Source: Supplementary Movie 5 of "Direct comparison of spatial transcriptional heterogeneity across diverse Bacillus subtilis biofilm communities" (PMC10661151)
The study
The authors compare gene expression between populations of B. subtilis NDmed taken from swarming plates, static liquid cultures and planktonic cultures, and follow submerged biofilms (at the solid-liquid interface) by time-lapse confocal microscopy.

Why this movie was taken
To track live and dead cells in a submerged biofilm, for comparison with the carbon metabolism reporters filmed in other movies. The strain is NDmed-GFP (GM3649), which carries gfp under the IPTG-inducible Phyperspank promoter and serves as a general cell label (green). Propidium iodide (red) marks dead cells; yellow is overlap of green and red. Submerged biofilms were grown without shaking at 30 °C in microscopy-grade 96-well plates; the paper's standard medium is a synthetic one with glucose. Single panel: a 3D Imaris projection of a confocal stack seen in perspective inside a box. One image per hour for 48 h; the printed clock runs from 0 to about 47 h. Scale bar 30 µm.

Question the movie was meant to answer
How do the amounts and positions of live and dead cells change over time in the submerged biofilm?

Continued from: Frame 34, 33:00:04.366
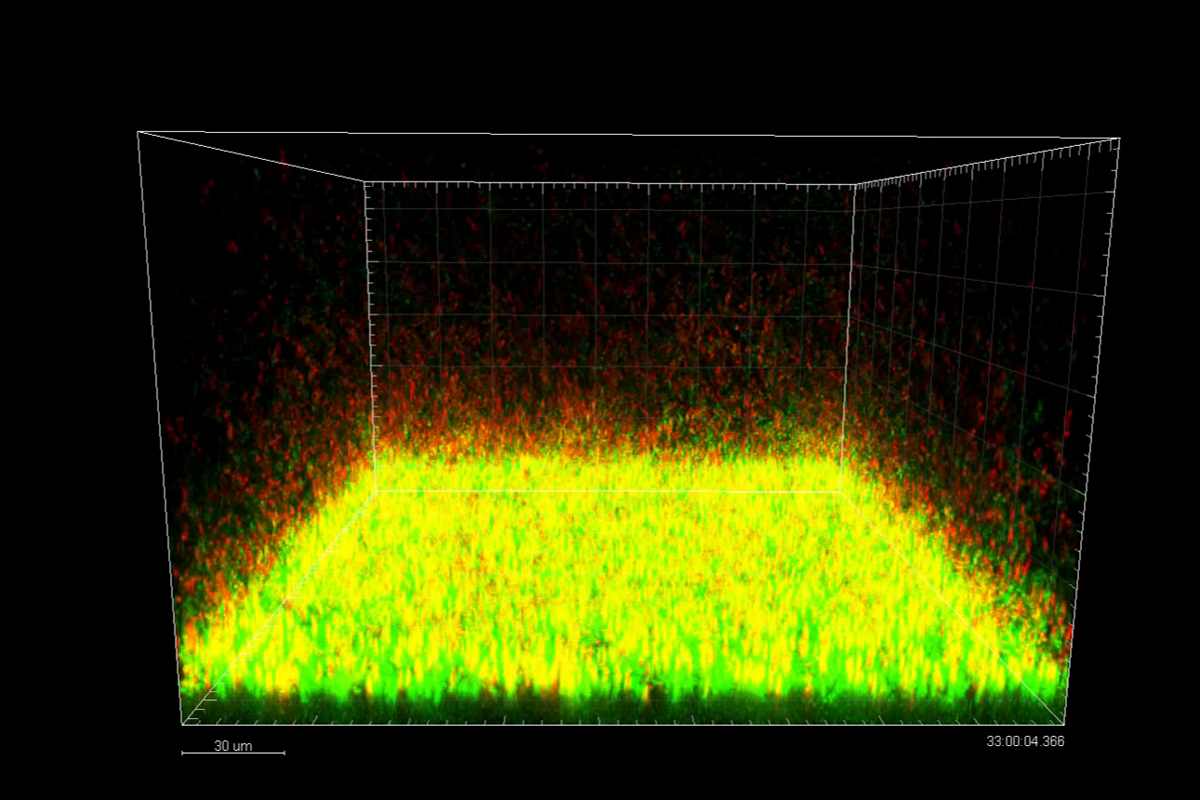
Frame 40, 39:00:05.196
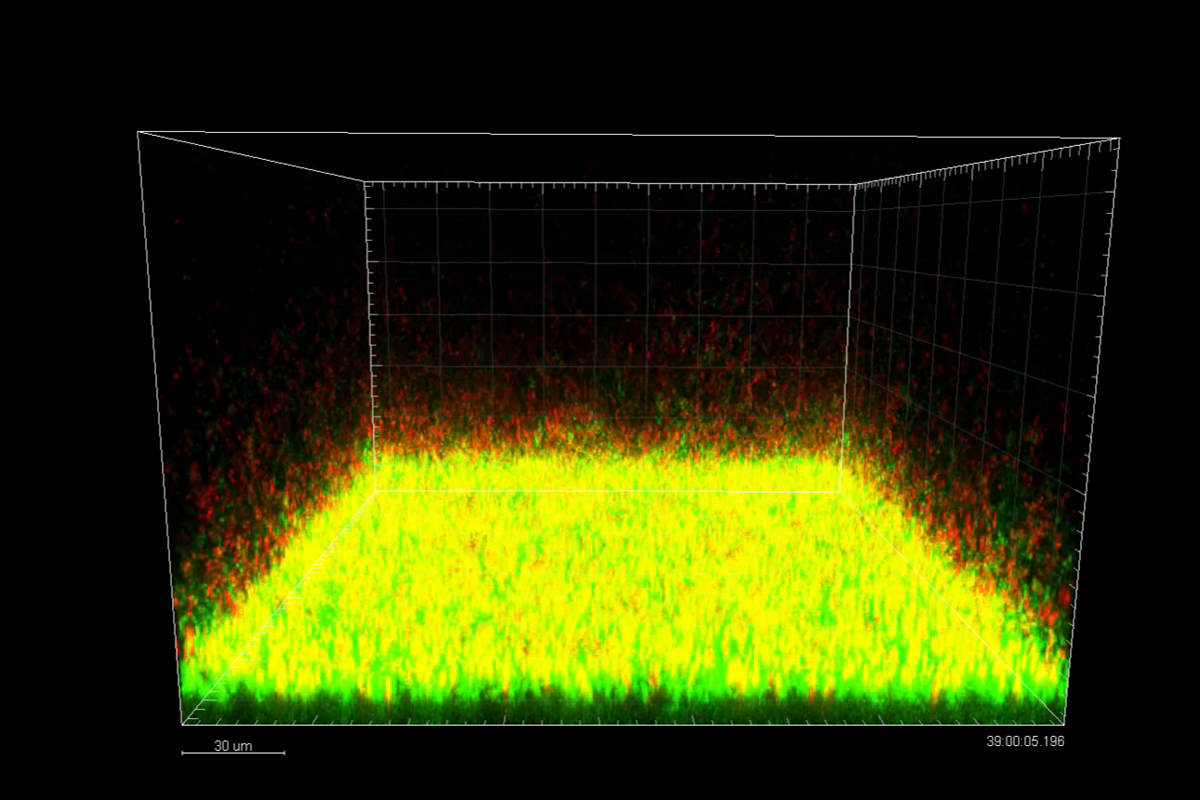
The community stays in its slow late phase: the liquid keeps clearing while the floor population holds its ground. Propidium iodide-positive cells thin out hour by hour, most clearly in the upper liquid, and the sparse GFP-positive specks there also fade. The remaining dead cells are concentrated in a lower, dimmer band just above the carpet. This gradual loss, without a new burst, suggests that settling, lysis and DNA breakdown now outpace the supply of corpses, although a dense carpet could still dim signal from above.

The carpet neither thickens nor breaks up, so matrix probably keeps live cells and corpses together. GFP and propidium iodide overlap across nearly all of it, with only small mostly dead patches. Along the front base, the GFP-only strip persists and looks slightly more continuous, consistent with survivors near the floor. Spread of the GFP signal, now saturated over about half the carpet, or poor dye access could also produce that strip, so the earlier placement of survivors there remains tentative.

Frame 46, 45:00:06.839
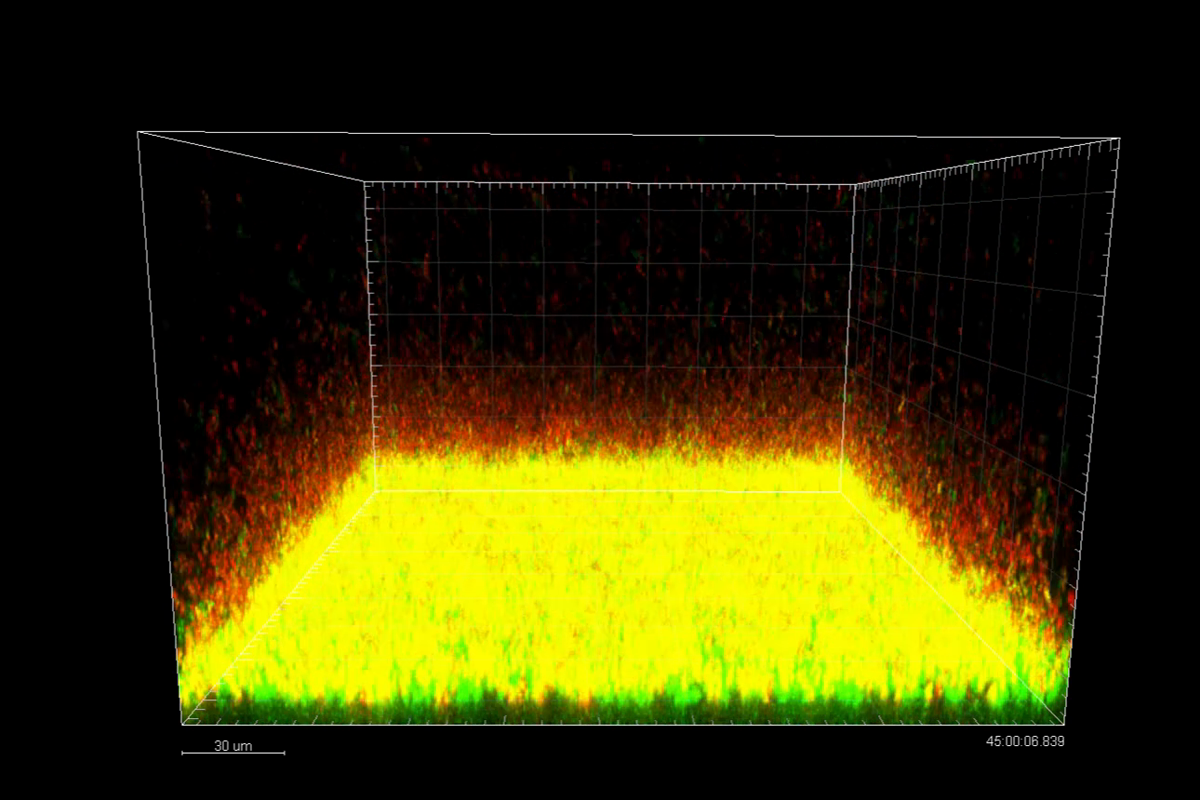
Propidium iodide signal rises a third time, so the late clearing was another lull and not a lasting steady state. Positive cells keep thinning in the liquid until about 41 hours. From 42 hours a mostly dead band rebuilds over the carpet, then thickens and reaches higher, while sparse dead cells reappear near the top from 43 hours. Their return through an unthinned carpet argues against optical dimming as the main cause of the earlier clearing. New death at the carpet surface, shedding of corpses, or both could supply them; sinking from above is also possible, since pellicles of another strain have been seen to release settling plumes at about 44 hours (PMC6499031). Nutrient exhaustion and autolysis are candidate drivers: in a companion well the gluconeogenic *gapB* reporter switches on between about 40 and 45 hours, and in another *skfA* toxin expression keeps rising. Lysis of sporulating mother cells is possible, but neither marker identifies spores.

Within the carpet, GFP-only patches shrink until overlap with propidium iodide is almost continuous, and the GFP-only strip along the front base narrows and breaks up. Any refuge for survivors near the floor may be shrinking, but dye bound to DNA released into the matrix would look the same, and saturated, merged signals prevent counting. The carpet remains intact without clear growth, so corpses probably stay held in its matrix beside GFP-retaining cells.

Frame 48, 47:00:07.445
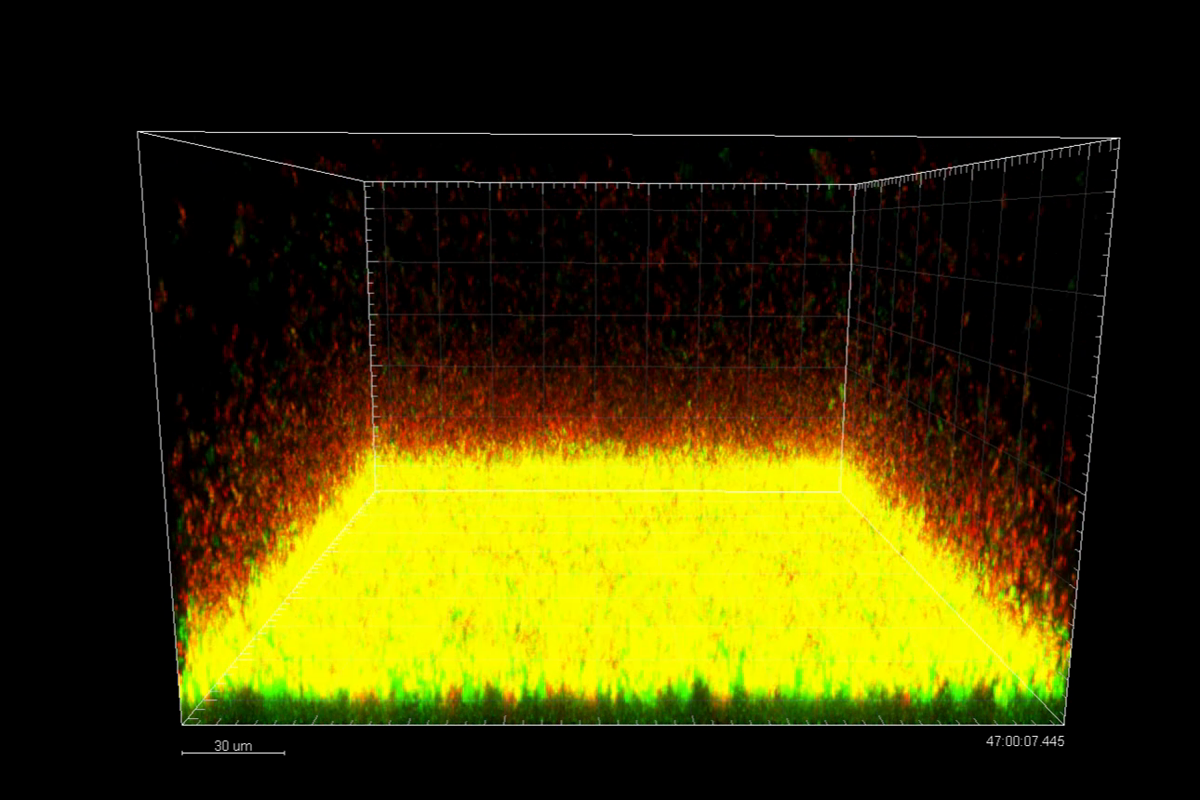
The third rise in propidium iodide continues to the end of the movie, both in the liquid and within the carpet. Positive cells stay densest just above the carpet, and more of them lie scattered toward the top by 47 hours. A few GFP-positive specks and small mixed clumps appear among them, so the carpet is probably shedding live and dead cells together, although drift from elsewhere in the well is possible. Any new death at the surface would add to this supply.

The carpet keeps its height while its propidium iodide signal still brightens, and the GFP-only strip at the front base becomes thinner and more broken. Over two days, then, the community passes from mostly live chains to a dense, persistent mixed layer beneath a mostly dead band that waxes and wanes. From early in the carpet stage, carpet cells largely hold their places from hour to hour, whereas those in the liquid do not, so the band is a moving population and its waves could come from shedding and settling as well as from repeated starvation and lysis. These markers cannot show whether survivors are still growing.

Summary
*B. subtilis* colonises the floor as non-motile chains, becomes a dense carpet, then accumulates propidium iodide-positive cells in and above it. At 0 h, nearly all cells are live rods, short chains and small clusters. By 2-5 h, chains lengthen, buckle and close into a mesh; between 4 and 5 h the liquid fills with live single cells, probably motile. By 9 h, short cells pack the mesh into a carpet. From about 11 h, propidium iodide-positive cells appear at many depths, and by 15 h form a mostly dead layer over the carpet. They thin by 21 h, rise again to a peak near 24 h together with a brief lift of GFP-positive cells, fall back by 26 h, thin slowly until about 41 h, and rise a third time from 42 h to the end. Meanwhile GFP and propidium iodide overlap more, becoming almost continuous by 47 h. The carpet stays intact with no lasting gain in height after about 6 h. Starvation, autolysis, shedding, settling and DNA breakdown could drive these shifts, but none was measured.

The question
The movie answers this partly. Position is clearest: live cells occupy the floor and the liquid at 0-5 h, with scattered dead cells. From 15 h, dead cells dominate the zone just above the carpet, while GFP-positive cells remain abundant within it (21, 33 and 47 h). The amount of propidium iodide signal in the carpet rises overall, but the band above it waxes and wanes. Cells in the carpet largely keep their places from hour to hour; those in the band do not, so it is a moving population. Live and dead fractions inside the carpet cannot be read late on: overlap may mean recently dead cells holding GFP, saturation, neighbours merged in projection, or dye on extracellular DNA around live cells, as in other biofilms (PMC6482146). Loss of GFP from dead cells and dimming with depth also bias counts. Only one field is shown, without quantification.

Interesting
1. Live single cells fill the liquid between 4 and 5 h, before the long chains become hard to trace. A companion film shows *hag*-expressing single cells filling the liquid in the same hour above *tapA*-expressing chains, so a SigD-driven switch to motility and cell separation is likely. Test the source of these cells with fast imaging of swimming, and *hag* and *lytF* mutants.

2. Dead cells appear at many depths around 11 h, while local live cells barely decline, then the dead band rises and clears repeatedly. Some dead cells probably arrived already dead. In companion wells a glycolytic reporter is still bright until about 15 h and *skfA* is barely detectable until about 21-24 h, so oxygen loss, autolysins or prophage fit the onset better than glucose exhaustion or Skf; the third rise coincides with *gapB* switching on. I am confident of the onset, less of repeated death, since shedding, drift and sinking from above could mimic it. Test with replicate wells, imaging every few minutes, oxygen sensors, glucose feeding, and autolysin, prophage or *skf/sdp* mutants.

3. A GFP-only strip lies at the front base, the one place seen without the upper carpet in front of it. It widens until about 39 h, then thins and breaks up by 47 h. It could be a refuge of survivors that shrinks late, but confidence is low: a fixed channel offset would not change width, yet saturated GFP spreading beyond the weaker dye, or poor dye access, could. Test with unsaturated single optical sections, DNase treatment, sectioned biofilms stained afterwards, and viable counts.

